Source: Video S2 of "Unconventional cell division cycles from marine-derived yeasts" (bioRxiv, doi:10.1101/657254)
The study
The authors cultured fungi from the marine environment around Woods Hole, Massachusetts, including plankton tows, sediment, sponge and coral. They filmed isolates by time-lapse microscopy to describe how they grow and divide, concentrating on four black (melanized) yeasts and comparing them with the standard model yeasts.

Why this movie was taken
It is part of the basic description of one black yeast, Knufia petricola, isolated from a plankton tow in Buzzards Bay. It is a wild isolate with no mutation, drug or fluorescent marker. Images are transmitted-light differential interference contrast (DIC), 40x, so grey shading reflects optical relief, not a label. Cells sit between a coverslip and an agar pad of the medium type on which they were isolated. The two side-by-side panels are two separate examples. Frames are 5 min apart; the printed clock (hours:minutes) runs from 00:00 to 33:15. Scale bar 10 µm.

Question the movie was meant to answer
How do cells of this fungus grow and divide, where and when do new cells appear, and what form does the colony take?

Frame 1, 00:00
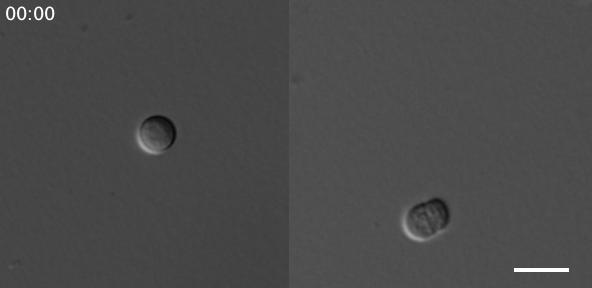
Knufia petricola is a black, rock-inhabiting ascomycete, found here in plankton. Its cells are bounded by a stiff, melanized wall, so a cell can grow only where new wall material is delivered and the old wall yields to turgor, and it can divide only by building a septum across itself. A budding yeast such as Saccharomyces pushes a daughter out through a narrow neck and then cuts it off, whereas fission yeast elongates and splits in the middle. In related black fungi, cells may swell and partition internally, often staying joined in compact clumps. The movie tests which of these rules this isolate follows, and whether daughters separate.

The two founders start at different stages. One is a single round cell about 7 µm across, with a smooth outline and no bud or cross-wall, so it has no visible growth axis yet. The other is already a two-compartment body, slightly pinched at the waist, with a line across it that is probably a septum. Its two lobes remain attached and share a broad face, unlike a narrow bud neck. One frame cannot say whether it arose by budding or by septation of an enlarged cell. Nuclei are not resolved, so their number is unknown.

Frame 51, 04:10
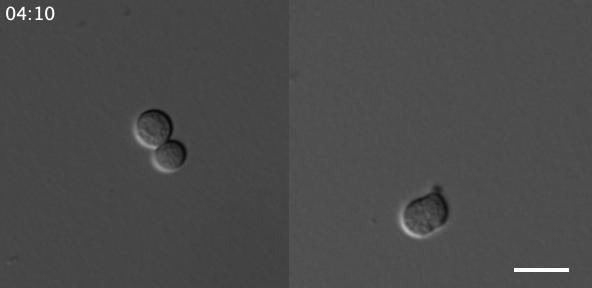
The round founder divides by budding: it breaks symmetry and directs growth to one small patch of its surface. A bud appears there between 00:40 and 01:25, reaches about 5 µm by 02:05, then slows and is close to 6 µm at 04:10. The mother stays near 7 µm, so nearly all visible expansion is in the daughter. In budding yeasts, Cdc42 and actin cables steer secretion into the bud; a similar machinery probably works here. The bud stays round, suggesting that new wall is spread over its surface rather than confined to a tip. Its slowing would fit a switch toward mitosis and septation, but neither is resolved, and the pair remains joined at a narrow neck.

The two-lobed body barely enlarges for over three hours, then starts a small bud on its smaller lobe between 03:30 and 04:10. That lobe can therefore begin a new bud without leaving its partner, which would build a clump if repeated.

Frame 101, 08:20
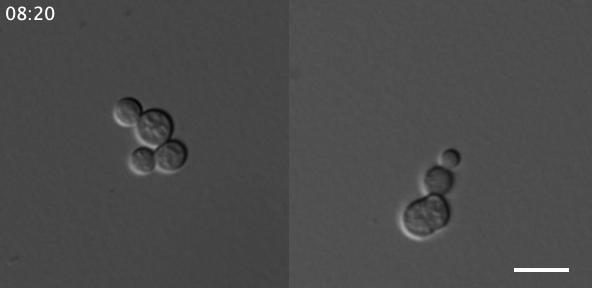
Each unit is now budding again while still attached, so division turns single cells into branched clusters. In the round founder's family the daughter starts first, with a bud clear by 05:35, and the mother follows by 06:15, making four cells by 08:20. Budding yeast daughters born small usually lag their mothers; this one does not, perhaps because it was already near full size. The mother's two buds began roughly 4–5.5 h apart.

Bud sites vary: the mother's second bud lies almost opposite its first, whereas the daughter's lies to one side, toward the mother. Each bud swells quickly to about 5 µm, then slows, while its parent barely grows.

The two-lobed body's bud also reaches about 5 µm and, by 07:40, buds from its far end, forming a chain. Rebudding suggests that these daughters already have their own nuclei and probably septa, but neither is resolved. The lobes' coarser, shifting interior may be vacuoles or nuclear movement. The persistent joins suggest incomplete wall separation, though confinement under the coverslip could also hold separated cells together.

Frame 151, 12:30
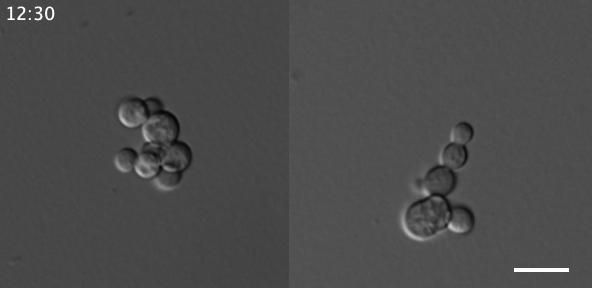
Both families keep budding without releasing daughters, so chains are becoming branched clumps. In the round founder's family, the first daughter makes its second bud by 09:45, roughly 4 h after its first. By 11:05 that daughter's own first bud is budding, and a further small cell, parent unclear, appears between it, the mother and the first daughter. By 11:50 another bud emerges between the mother and the mother's second daughter. That gives about eight cells, up from four, in just over 4 h.

The smaller lobe of the two-lobed body buds a second time from about 08:50, nearly 5 h after its first bud. The site is its outer flank, about 4 µm from the probable septum, and this lobe bud reaches about 5 µm, while the larger lobe makes no visible bud. The chain's end cell buds outward by 10:50, whereas the cell behind it starts a side bud only around 12:10. Daughters are thus fully competent parents, and repeat buds use new sites.

Several buds lie out of focus, so growth is also leaving the plane. Staying together while new buds crowd in favours persistent wall attachment, though it does not prove it.

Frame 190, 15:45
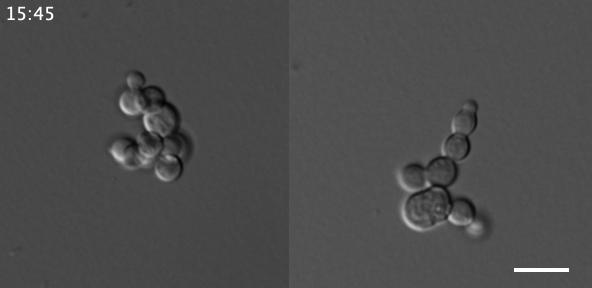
The clusters grow by lengthening at chain ends and branching behind them. The chain on the two-lobed body has gained each link from the newest cell, away from its parent, but at growing intervals: about 3, then 3.7, then 4.4 h between emergences. The latest end cell tapers to a point at about 15:05 and carries a small bud soon after, so secretion and wall loosening probably first focus on a narrow patch before the bud rounds up. Behind it, the first chain cell's side bud swells to about 5 µm, and the smaller lobe's second bud (the lobe bud) starts its own daughter by 13:10, out of the focal plane. The two-lobed body makes no new visible bud and hardly lengthens.

In the round founder's family, the mother's second daughter buds by 15:10, about 9 h after it emerged; this is its first clear bud, so cycle timing varies between siblings. An outer cell of the lower branch also becomes pointed by 15:45, perhaps an incipient bud. Neighbours shift in focus as the clump crowds and tilts, yet no cell visibly leaves, consistent with lasting wall joins.

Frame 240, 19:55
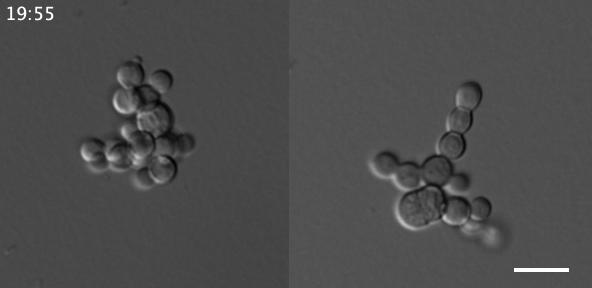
Both clusters now grow mainly by side branching, as cells behind the tips re-enter the budding cycle. In the round founder's family, the pointed outer cell does become a bud by 16:05, supporting incipient budding; it then rounds up, and a blurred cell lies below it by 19:15. A bud also emerges at about 16:00 beside the central cell just below the mother, and swells over the next hour. More buds come from an upper inner cell and the lowest cell by 18:30, and another blurred one appears at the far edge by 19:15. The top cell, itself a bud at 15:10, starts its own around 19:55.

On the two-lobed body's chain, the side cell tapers at about 15:55 and buds outward by 16:25, and the first chain cell starts its third bud opposite that branch by 18:45. The lobe bud makes a second daughter by 18:30, about 5 h after its first, while its out-of-plane branch lengthens. The chain's end cell reaches about 5 µm without rebudding.

The two-lobed body makes no new visible bud. It has lengthened slowly, by roughly a tenth since the start, with no second dividing line; its granular interior might reflect vacuolation. Attached cells thus keep independent cycles, probably each with its own polarity site.

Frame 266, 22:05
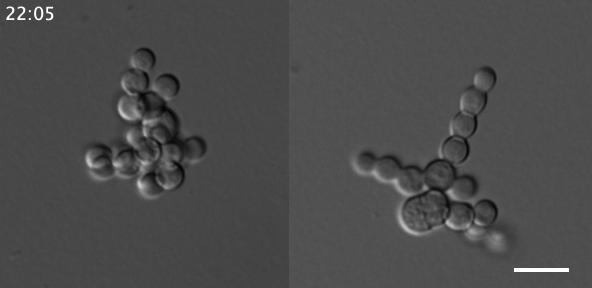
Both clusters are extending again from their outermost cells. On the two-lobed body's chain and its side branch, the end cells emerged about 50 min apart, yet both come to a point at about 20:05, carry small buds by 20:40, and have roughly 4 µm round daughters by 22:05. The chain's end cell has therefore waited about 5 h and the younger side-branch cell about 4 h. Their coincidence probably reflects unequal cycles meeting by chance rather than signalling between cells. Both bud from the pole away from the parent, so the branches stay fairly straight. This repeated taper strengthens the idea that polarized secretion starts on a narrow patch, then spreads to inflate a sphere.

Behind these tips, the first chain cell's third bud and the lobe bud's second daughter reach about 5 µm, while the two-lobed body still makes no new visible bud.

In the round founder's family, the top cell's bud swells to just over 4 µm. A new round profile overlaps the mother from about 20:50 and enlarges: probably a bud above or below her, parent unclear, though a vacuole is not excluded. No cell separates.

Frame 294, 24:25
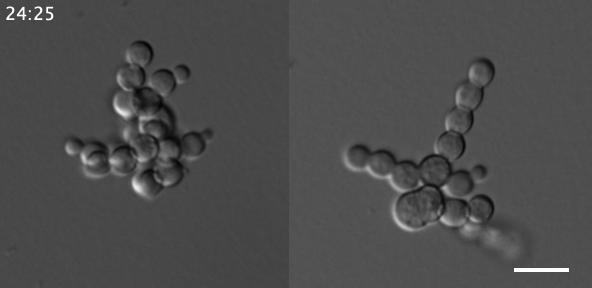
A new round of budding begins on both clusters, this time mostly in side cells on their rims. In the round founder's family, an outer cell of the side branch tapers by 22:50 and has a small bud by 23:15, when the upper side cell also buds. Both buds reach about 3 µm by 24:25. The far-edge cell follows, pointed at 24:00 and budded by 24:25, and a tiny nub on a lower cell may be another bud.

On the two-lobed body's chain, the first chain cell's third bud tapers at 23:15 and buds by 23:40, roughly 4.5 h after emerging. The lobe bud's second daughter, about 6 h old, has no visible bud, so age alone does not set the timing.

These buds point outward, perhaps through distal-pole site selection, though crowding could favour free surface. The chain tips now swell to nearly 5 µm without rebudding, so growth alternates between emergence and filling. The profile over the mother also enlarges, favouring a bud over a vacuole. The two-lobed body has no new visible bud, and no cell leaves.

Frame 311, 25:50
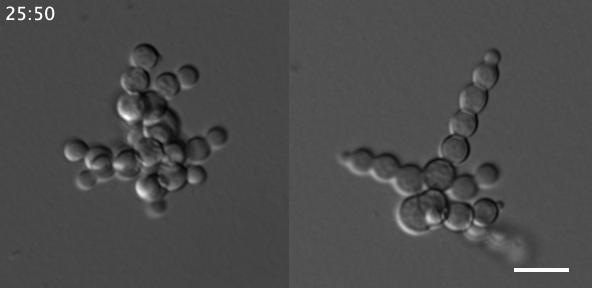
Both clusters are in a burst of budding, and independently timed cells keep adding daughters on the outer edge. In the round founder's family, the tiny nub on the lower cell proves to be a bud by 24:40. The lowest cell and the blurred cell under the side branch bud by about 25:00. These three daughters reach about 3.5 µm, while the older rim buds fill to 4–4.5 µm.

On the two-lobed body's chain, the end cell tapers at 24:40 and has a bud by 25:10. The side branch's tip follows about half an hour later. Their earlier near-synchrony has loosened, which favours separate cell-cycle clocks over a shared signal. Both again bud away from their parent, after 4.5–5 h. The lobe bud's second daughter finally buds by 25:35, roughly 7 h after appearing, so it was slow rather than arrested.

A rounded profile grows over the two-lobed body's smaller lobe from about 24:35. It has the same direction of light and dark shading as whole cells and enlarges steadily, so it is probably a bud growing out of plane, the lobe's third, although a vacuole is not excluded. No cell detaches.

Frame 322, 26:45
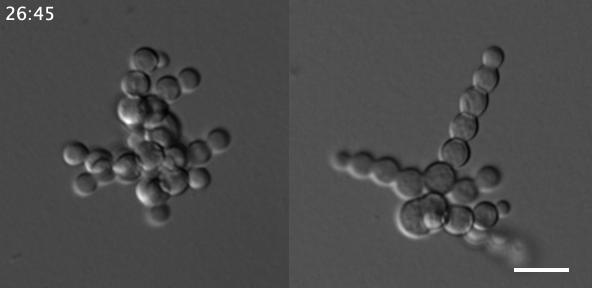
Both clusters are now mostly filling the buds from the last burst, and only one clear new bud appears. On the two-lobed body's chain, the end bud inflates from about 3 to 4 µm and the side branch's tip bud from a narrow point to roughly 3 µm, while their parents hold their size. The lobe bud's second daughter, slow to start, expands its bud to about 2.5 µm, so its delay was probably before bud emergence rather than in growth itself.

In the round founder's family, the topmost cell has a distinct bud by 26:10, about 6 h after it emerged. This bud forms on its flank despite free space at the distal pole, so distal siting is a tendency rather than a rule. A small profile also enlarges among the crowded central cells, probably a bud of unclear parentage.

The rounded profile over the two-lobed body's smaller lobe keeps enlarging, which favours an overlapping bud, though a vacuole remains possible. No cell separates.

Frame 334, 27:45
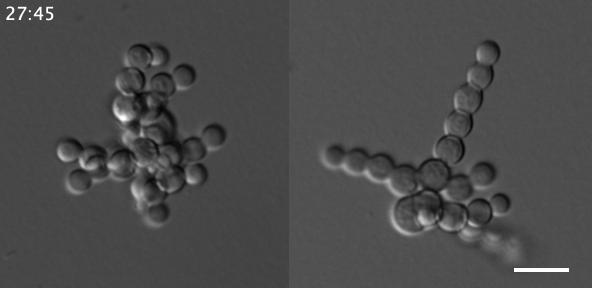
The clusters are still mostly filling existing buds, with parents supplying growth to daughters while barely enlarging themselves. The lobe bud's second daughter expands its bud from about 2.5 to just over 3.5 µm, roughly a threefold rise in volume within an hour. The side branch's tip bud goes from about 3 to 4 µm, while the older chain-end bud gains little. This fits fast early inflation that slows near 4 µm, probably as secretion into the bud falls and its wall stiffens.

In the round founder's family, the topmost cell's flank bud also fills to about 4 µm, so a bud sited off the distal pole grows normally. Two inner sites become active despite crowding. A small protrusion appears under the bright lowest cell around 27:15–27:25 and persists, probably a new bud. From about 26:55 a rounded profile also grows gradually over the dark inner cell beside the bright upper one, probably an overlapping bud of unclear parentage. Other small central profiles remain too overlapped to assign parents.

The profile over the two-lobed body's smaller lobe enlarges more slowly, as a filling bud would, though a vacuole is still not excluded. No cell separates.

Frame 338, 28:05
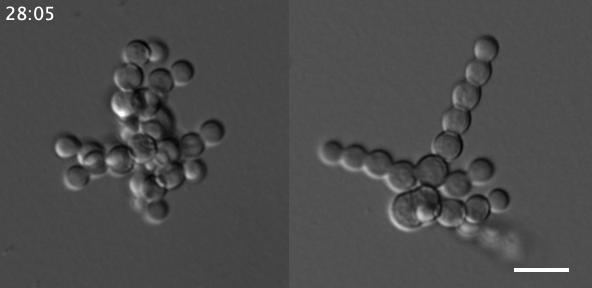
Inner cells provide the new growth in these 20 minutes, while the rim pauses. At the base of the two-lobed body's side branch a small dark crescent forms at the edge of the branch's first cell, faint at 27:45 and clear by 27:55, probably an emerging bud facing the crowded angle with the first chain cell and the body. In the round founder's family, the protrusion under the bright lowest cell widens into a separate blurred profile, so it is very probably a bud growing out of the focal plane.

Most daughters from the last burst are near 4 µm and gain little measurable size, including the bud on the lobe bud's second daughter, which more than tripled in volume over the previous hour. That fits growth slowing as a bud nears full size, while parent and daughter probably complete nuclear division and septation, neither of which is resolved here. With a cycle of 4–5 h or more, such a lull at the rim is expected between bud emergences and does not imply arrest.

The rounded profile over the inner cell beside the bright upper one keeps brightening and stays in place, which favours an overlapping bud over a passing tilt. Both clusters remain intact.

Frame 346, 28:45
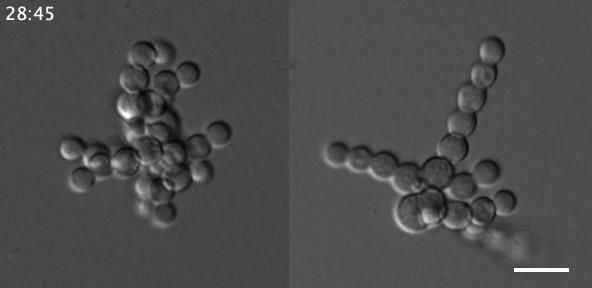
Most of the rim cells are still in the lull between bud emergence and the next cycle, while the new inner buds keep growing. At the base of the two-lobed body's side branch, the small nub enlarges and gains its own bright and dark edges by 28:45, in the angle between the branch's first cell, the first chain cell and the body. It grew out from the edge of the branch's first cell, which is its likeliest parent. If so, an inner cell has again chosen a new site, here facing its crowded neighbours, so free space is not required for budding.

Buds from the last burst stay near 4 µm. Several of their parents, including the chain cell behind the end bud and the lobe bud's second daughter, show coarser interiors with a spot or two. That could be nuclear movement before division, but vacuoles or a focus change could look the same, and no septum is resolved.

In the round founder's family, the out-of-focus bud under the bright lowest cell rounds up into a distinct profile, and the one over the upper inner cell persists. No rim cell buds, and both clusters stay joined.

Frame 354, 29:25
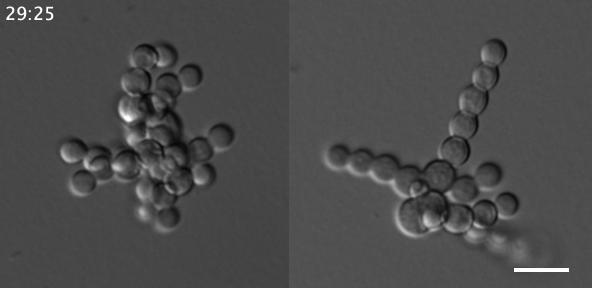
The probable bud at the base of the two-lobed body's side branch is now confirmed: the nub grows steadily into a distinct round profile, from about 2 µm to about 3 µm in 40 minutes, while the cells around it hold their size. Its small size and rounding fit the fast early phase of bud inflation, with secretion probably concentrated into the new daughter. It is expanding in the crowded angle between the branch, the first chain cell and the body, so contact with neighbours has not blocked wall expansion, though the bud may be escaping partly above or below them. Its parent is probably the branch's first cell.

Elsewhere both families remain in the lull. Earlier buds stay near 4 µm, and no outer cell clearly tapers. The spot in the chain cell behind the end bud fades after about 28:50, which would fit nuclear or vacuolar movement, but no septum is resolved. In the round founder's family, the rounded profile over the inner cell beside the bright upper one is larger and better defined than an hour earlier, so it is more likely an overlapping bud than a tilt or focus change. No cell separates.

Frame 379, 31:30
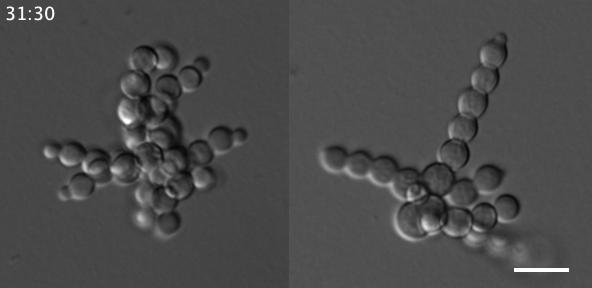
The lull ends in a new wave of budding, this time from the outermost daughters made in the 23:15–25:10 burst. In the round founder's family, the side branch's end cell tapers at 29:45 and has a bud by 30:05. The daughters of the far-edge and upper side cells follow by about 30:30, and the cell below the side branch by 30:50. The buds are now roughly 2.5–3 µm and their parents barely enlarge. All four point outward, favouring distal sites for a daughter's first bud.

On the two-lobed body's chain, the end cell tapers at 30:50 and carries a nub by 31:10–31:30. The outer cell beside the first chain cell becomes pointed at 31:30, probably an incipient bud, while the side branch's tip remains unbudded.

These daughters waited about 5.5–7 h. The chain end itself took 3 h for its first link, 4.5–5 h for the links of the past ten hours and now about 6 h, so its cycle is lengthening, perhaps through local nutrient depletion or imaging stress. In cultured K. petricola, scarce carbon or nitrogen does reduce growth [PMC13599489], but nutrients are not reported here. No cell separates.

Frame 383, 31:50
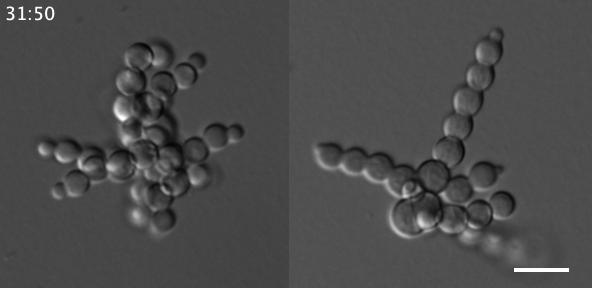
The wave of budding now spreads to the other tips of the two-lobed body's family. The outer cell beside the first chain cell, pointed at 31:30, carries a narrow nub by 31:45–31:50, confirming an incipient bud. This is its first visible bud, about 8 h after it emerged. The side branch's end cell starts to taper from about 31:35 and is clearly pointed by 31:50, probably as secretion and wall loosening focus on its distal pole.

That taper trails the chain end's by about 50 min, against about half an hour in the previous round and almost none in the one before, so the two tips are drifting apart. Both have nevertheless slowed to about 6 h, so a shared condition such as nutrient depletion probably slows them while each keeps its own clock. The chain end's bud inflates slightly, to about 2–2.5 µm.

In the round founder's family, the four recent buds remain near 3 µm. A blurred profile appears outside the lower cell's rounded daughter from about 31:40, probably a bud growing out of the focal plane. No cell separates.

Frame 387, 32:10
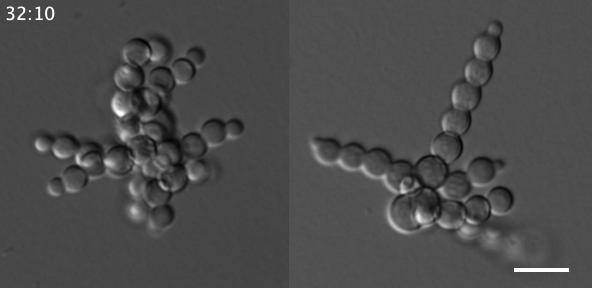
The wave of budding continues as the side branch on the two-lobed body's chain passes from polarization to bud emergence. Its end cell, pointed at 31:50, now carries a narrow projection about 1-1.5 µm wide, set off by a slight shoulder, while its round body hardly enlarges. Secretion and wall loosening are probably still confined to that small distal patch, before growth spreads and rounds up the bud.

The neighbouring tips show later stages of this sequence. The outer cell beside the first chain cell has a small, slowly widening nub, and the chain end's bud rounds up to nearly 3 µm. In the round founder's family, the four recent buds gain only slightly, to just over 3 µm. The blurred profile outside the lower cell's daughter becomes more distinct, and the lowest cell's outline draws out into a faint point from about 32:05, perhaps an incipient bud. The profile over the two-lobed body's smaller lobe keeps its size and shading, as expected of a bud that has finished filling, though a vacuole is not excluded. Parents and daughters remain joined.

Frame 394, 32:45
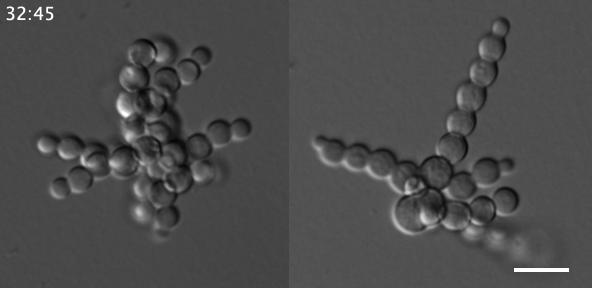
The newest buds move from emergence into inflation as secretion, probably confined at first to a narrow patch, spreads around the daughter wall. On the two-lobed body's chain, the side branch's projection widens into a rounded bud about 2 µm across. The nub on the outer cell beside the first chain cell fills to roughly 2.5 µm, while the chain end's bud, the oldest of the three, gains little and stays near 3 µm. The parents hold their size, so new wall still goes to the daughters.

In the round founder's family, the four buds grow from just over 3 to about 3.5–4 µm, nearing the size at which earlier buds slowed. The faint point beneath the lowest cell becomes a distinct, blurred bulge by 32:35–32:45, probably a new bud growing out of the focal plane. That cell emerged around 24:55, so it waited about 7 h, in keeping with the lengthened cycles. The blurred profile outside the lower cell's daughter persists, so at least two of the newest buds are leaving the plane. No cell separates.

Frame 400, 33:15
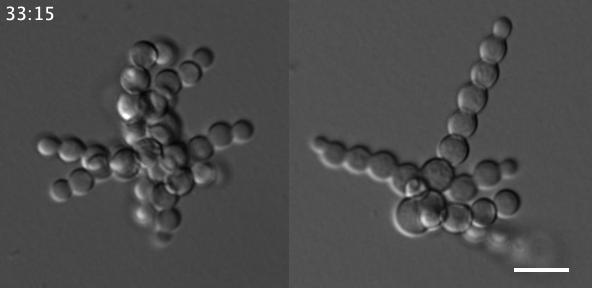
The newest buds keep inflating while their parents hold their size. On the two-lobed body's chain, the side branch's bud grows from about 2 to 2.5-3 µm, and the bud on the outer cell beside the first chain cell nears 3 µm. The chain end's older bud gains only slightly. In the round founder's family, the blurred bulge under the lowest cell enlarges into a rounded profile, so it is very probably an out-of-plane bud, while the four earlier buds approach 4 µm and slow. The profile over the two-lobed body's smaller lobe is unchanged; if it is a bud, that lobe has budded three times while the larger lobe has made no visible bud.

The movie thus shows this isolate multiplying by budding from varied sites. Distal budding extends chains, side budding branches them, and daughters bud without detaching. Incomplete wall separation probably holds these clusters together; melanized K. petricola cells of another strain also clump and must be separated mechanically [PMC10512386]. Septa between buds and parents and the nuclei remain unresolved, as does the origin of the two-lobed founder.

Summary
*Knufia petricola* multiplies by budding. A stiff-walled cell directs growth to a small patch of its surface, inflates a daughter there while hardly enlarging itself, and stays joined to it. The round founder, about 7 µm across, made its first bud at about 01:00, and the smaller lobe of its two-lobed neighbour budded by 04:10. The daughters then budded without leaving. Between about 07:05 and 31:10, six successive end buds produced an unbranched run of six cells beyond the first chain cell, while side buds built branches and crowded clumps. Buds filled to about 4–5 µm, first quickly and then slowly. Attached cells kept their own timing, producing bursts at the rim (about 23:15–25:35 and 29:45–32:10) separated by a lull in which a few, mainly inner, cells budded. The chain-end interval lengthened unevenly from about 3 h to 6 h, perhaps through nutrient depletion or imaging stress. By 33:15 the round founder's family had at least 30 visible cells. The machinery is not labelled; Cdc42-guided secretion is inferred from other yeasts.

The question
The movie answers the question clearly for how and when new cells appear, and partly for division. The round founder (00:00, then 00:55–04:10) shows budding rather than medial fission. Both mothers and daughters bud, at about 3–9 h intervals. Sites vary: tip cells usually bud away from their parent (20:05–22:05, 31:30–33:15), whereas other cells bud from their sides, some facing crowded neighbours (12:10, 26:10, 27:55). Cells accumulate as branched chains and compact clumps, with no visible release through 33:15. Confinement alone is an unlikely reason: daughters of *Hortaea werneckii*, another black yeast in the same study, do slide apart. Melanized *K. petricola* cells of another strain also clump and need mechanical separation [PMC10512386]. Septation of buds and nuclear division are unresolved here, though cells of that strain have single nuclei [PMC7745021]. The two-lobed founder's origin is unknown, and two families cannot represent the whole species.

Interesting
1. Cells behind the main chain's tip seem to go quiet. The second chain cell, present since 07:05, made one visible bud and no side bud by 33:15, and the next three cells also made only their end bud, yet the first chain cell budded repeatedly. Position or lineage may limit repeat budding. Confidence is moderate, because out-of-plane buds could be missed. Z-stack lineage tracking and laser ablation of the tip would test this.

2. Several cells taper before a bud rounds up (15:05, 20:05–22:05, 31:30–33:15), suggesting a switch from focused to dispersed secretion. The shape change is fairly certain, the mechanism speculative. Tagged Cdc42, exocyst and actin, with pulse-labelled wall, would test it.

3. The two lobes of the second founder behave differently. The smaller lobe budded at about 04:05 and 08:50, and probably again from 24:35, while the larger made no visible bud. The body also lengthened from about 8.1 to 9.6 µm between its rims over the movie, whereas the round founder stayed the same size for its first 9 h. Only one dividing line was seen, so there is no sign of further internal partition. Confidence in the slow lengthening is moderate, since tilt could contribute, and an out-of-plane bud on the larger lobe could be missed. Three-dimensional imaging with wall, nuclear and vacuole markers would show whether the lobes differ in age, nuclei or wall.

